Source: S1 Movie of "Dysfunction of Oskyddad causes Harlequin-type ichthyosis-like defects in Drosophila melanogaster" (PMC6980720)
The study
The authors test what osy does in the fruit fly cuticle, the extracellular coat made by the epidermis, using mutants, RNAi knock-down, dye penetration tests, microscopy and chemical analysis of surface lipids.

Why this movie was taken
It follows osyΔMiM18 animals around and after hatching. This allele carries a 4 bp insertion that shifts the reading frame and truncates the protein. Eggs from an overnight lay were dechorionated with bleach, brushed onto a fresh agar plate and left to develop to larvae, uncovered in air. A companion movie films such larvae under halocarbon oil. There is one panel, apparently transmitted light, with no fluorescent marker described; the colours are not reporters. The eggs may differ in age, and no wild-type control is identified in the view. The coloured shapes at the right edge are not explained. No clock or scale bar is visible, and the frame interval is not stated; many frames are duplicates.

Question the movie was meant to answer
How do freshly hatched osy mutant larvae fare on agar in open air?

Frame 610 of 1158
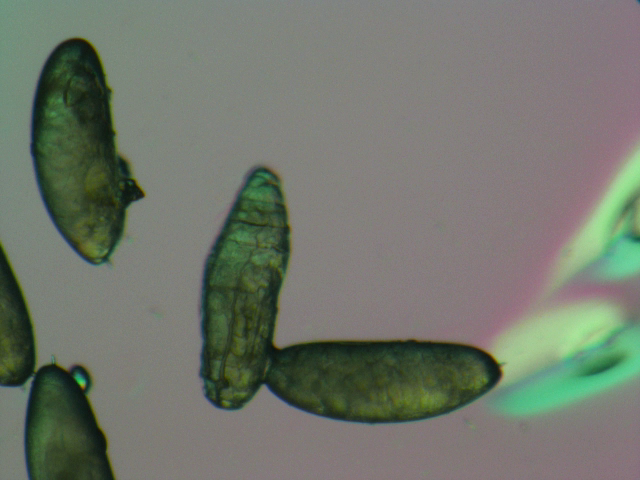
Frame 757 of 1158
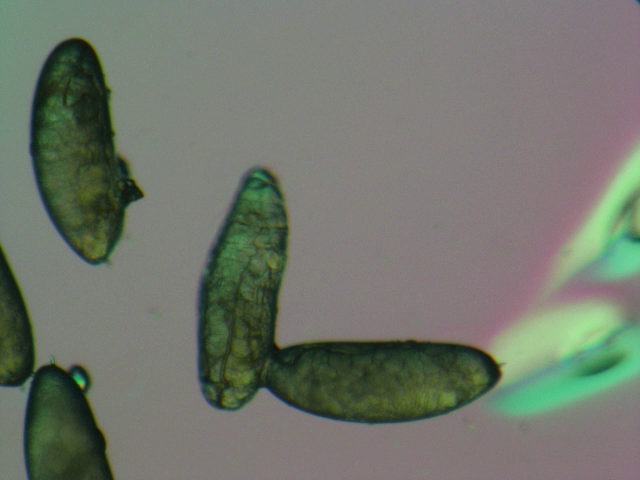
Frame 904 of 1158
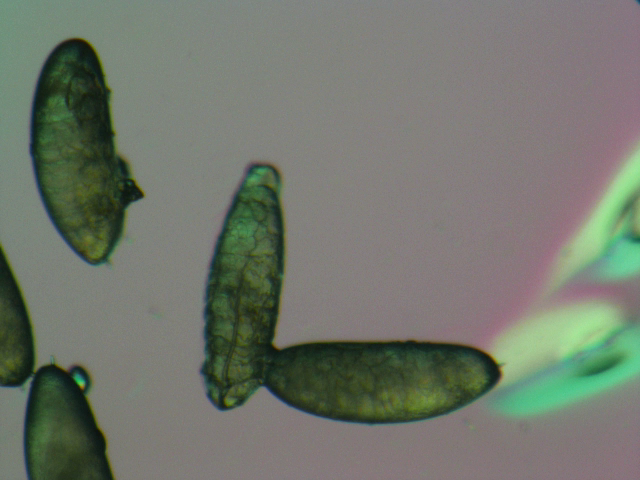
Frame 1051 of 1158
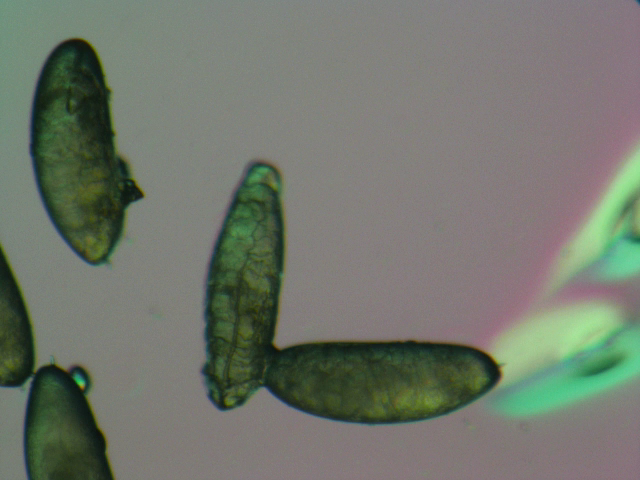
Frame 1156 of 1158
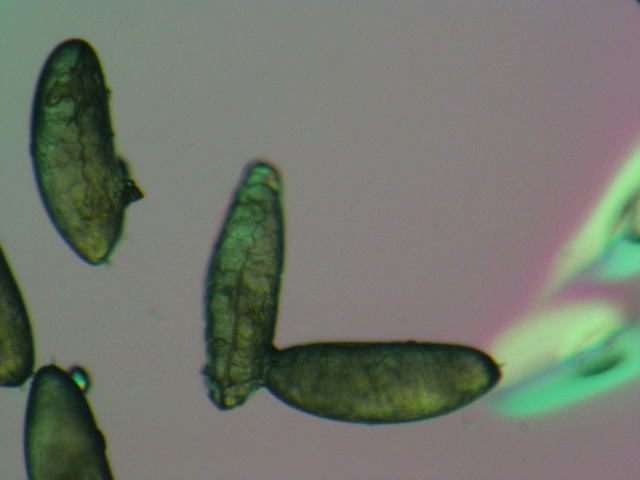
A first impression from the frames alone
Shrinkage comes as one brief step and then stalls. Seen: the trunk narrows by 4-9 per cent and the tail collapses between about 757 and 831; the outline then changes very little for over 300 frames while the larva still lies in air. Inference: a permanently leaky cuticle should keep losing water, so a plateau needs explaining. Cuticle may resist further inward collapse while thickness keeps falling, agar moisture may slow loss, or the step may be partly muscle relaxation or rolling.

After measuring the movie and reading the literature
Drying larva narrows once, then nearly stills
In the one fly larva filmed drying in air, the trunk narrowed by six to seven per cent in a single episode as its internal movements faded, then kept that width; the film cannot say whether water loss also stopped or why the narrowing came when it did.

The central question cannot be answered from this film: whether water loss itself came as a step and stopped. That needs mass or thickness, more larvae in air and a wild type, none of which is present. What can be measured is one outline, in one larva, through one episode.

In that larva the trunk step is real. Width stays near 91.4 px until 757, falls to 85.8 px by 851, and ends at 85.6 px. It holds at four thresholds (6.7-7.4% on free rows), landmarks do not drift, and the tracheal trunk keeps nearly the same relative place between the edges, which speaks against rolling as the main cause.

Two parts of the first reader's account do not hold. The tail looks as if it collapses, but it also slides forward. When the boundary follows the body, tail area falls by only 3% by the end; the tail changes shape more than size. And the outline as a whole does not stall: total area rises 1.5%, the animal lengthens about 2%, and the head region, after dipping 11%, ends 16% larger. Only trunk width is on a plateau.

Does the step need a special explanation? Earlier, while moving, the same larva changed trunk width by 4-6 px within 40 frames, as much as in the step. What is unusual is that the change stays. Internal activity was already declining; it peaks during the step, which is itself movement, and then drops close to, though still above, the level of static objects, while two neighbours remain active. Folds appear at the same time.

My preferred reading, at about 55%, is a last sustained shape change around death in an already slack animal. Death, slackness and muscle involvement are inferred. Passive buckling of a steadily drying cuticle, at about 30%, fits nearly as well. Length does not shorten, against simple muscle shortening; edge roughness barely changes, against plain buckling. An earlier idea that fluid moves from tail to head did not survive the body-following test.

The one larva under oil keeps moving, but its bending would hide a 5% step, so it is a weak control. The paper reports slackness, immobility, flattening and death without an outline time course. Its still series shows one mutant broadening rather than narrowing, which warns against any general statement. Crumpling larvae that lose water are known from schlaff. What is left as new is a single-animal time course: a modest caution that trunk width is a poor measure of drying.

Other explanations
1. Passive buckling of a steadily drying, slack cuticle, without muscle or death as trigger (about 30%). For: folds; almost constant width beforehand; tail area barely falls. Against: contour roughness hardly changes (0.50 to 0.60, back to 0.54), so folding of the edge is not measured. Needs thickness or mass.
2. A real burst of water loss that stops (about 7%). For: trunk and total area fall together. Against: total area and head then grow. Untested without thickness.
3. Rolling or tilt as main cause (about 4%). Against: tracheal trunk keeps its fractional place: 0.478 to 0.444, 0.459 to 0.457, 0.448 to 0.441. The first level moves by 0.03, so a slight turn is possible.
4. Flattening alone (about 3% for the step; likely contributes to later head and area growth). Against for the step: flattening should widen, not narrow.
5. Drift, focus, threshold, splice (about 1%): excluded for the trunk. The fixed-window artefact is real for the tail.

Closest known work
Nearest: PMC6980720 (source, opened): same allele and set-up; slackness, immobility, flattening, death. Left as new: the time course of trunk width in 1 larva, with one step and a trunk plateau.
PMC6440989 (Schlaff, opened at matched passages): mutant larvae freed from the egg contract and crumple with massive water loss; different cuticle layer, no kinetics in the passages read.
PMC3293903 (opened at matched passages): says larval cuticle is permeable and drying lowers internal pressure; no shape kinetics.
PMC5226733 (Obstructor-E; abstract only, not opened): oriented cuticle contraction at pupariation.
The earlier Snustorr paper was not found in the open searches, so its movies are unchecked.

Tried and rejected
Redistribution from tail to head: my fixed-row areas exaggerated it; body-following cuts leave the head change (-11% then +16%) but hardly any tail loss, so the claim was dropped. Clean head-to-tail wave: rejected, half times 767-771 anterior, 789-795 mid, 771-781 posterior trunk; the tail times (815-823) are confounded by its shift. Body-of-revolution proxy (-12%, then partly regained): not a volume, and it leaves out the tail. Edge roughness did not capture folds. Egg and upper-left embryo width controls failed, replaced by landmark registration. Oil tracking first jumped to eggs, redone. No claim of a heart or gut rhythm: weak spectral peaks. Time scale unknown: S2's 100 min over 1158 frames would give about 5 s per frame, but S1's rate is not stated.

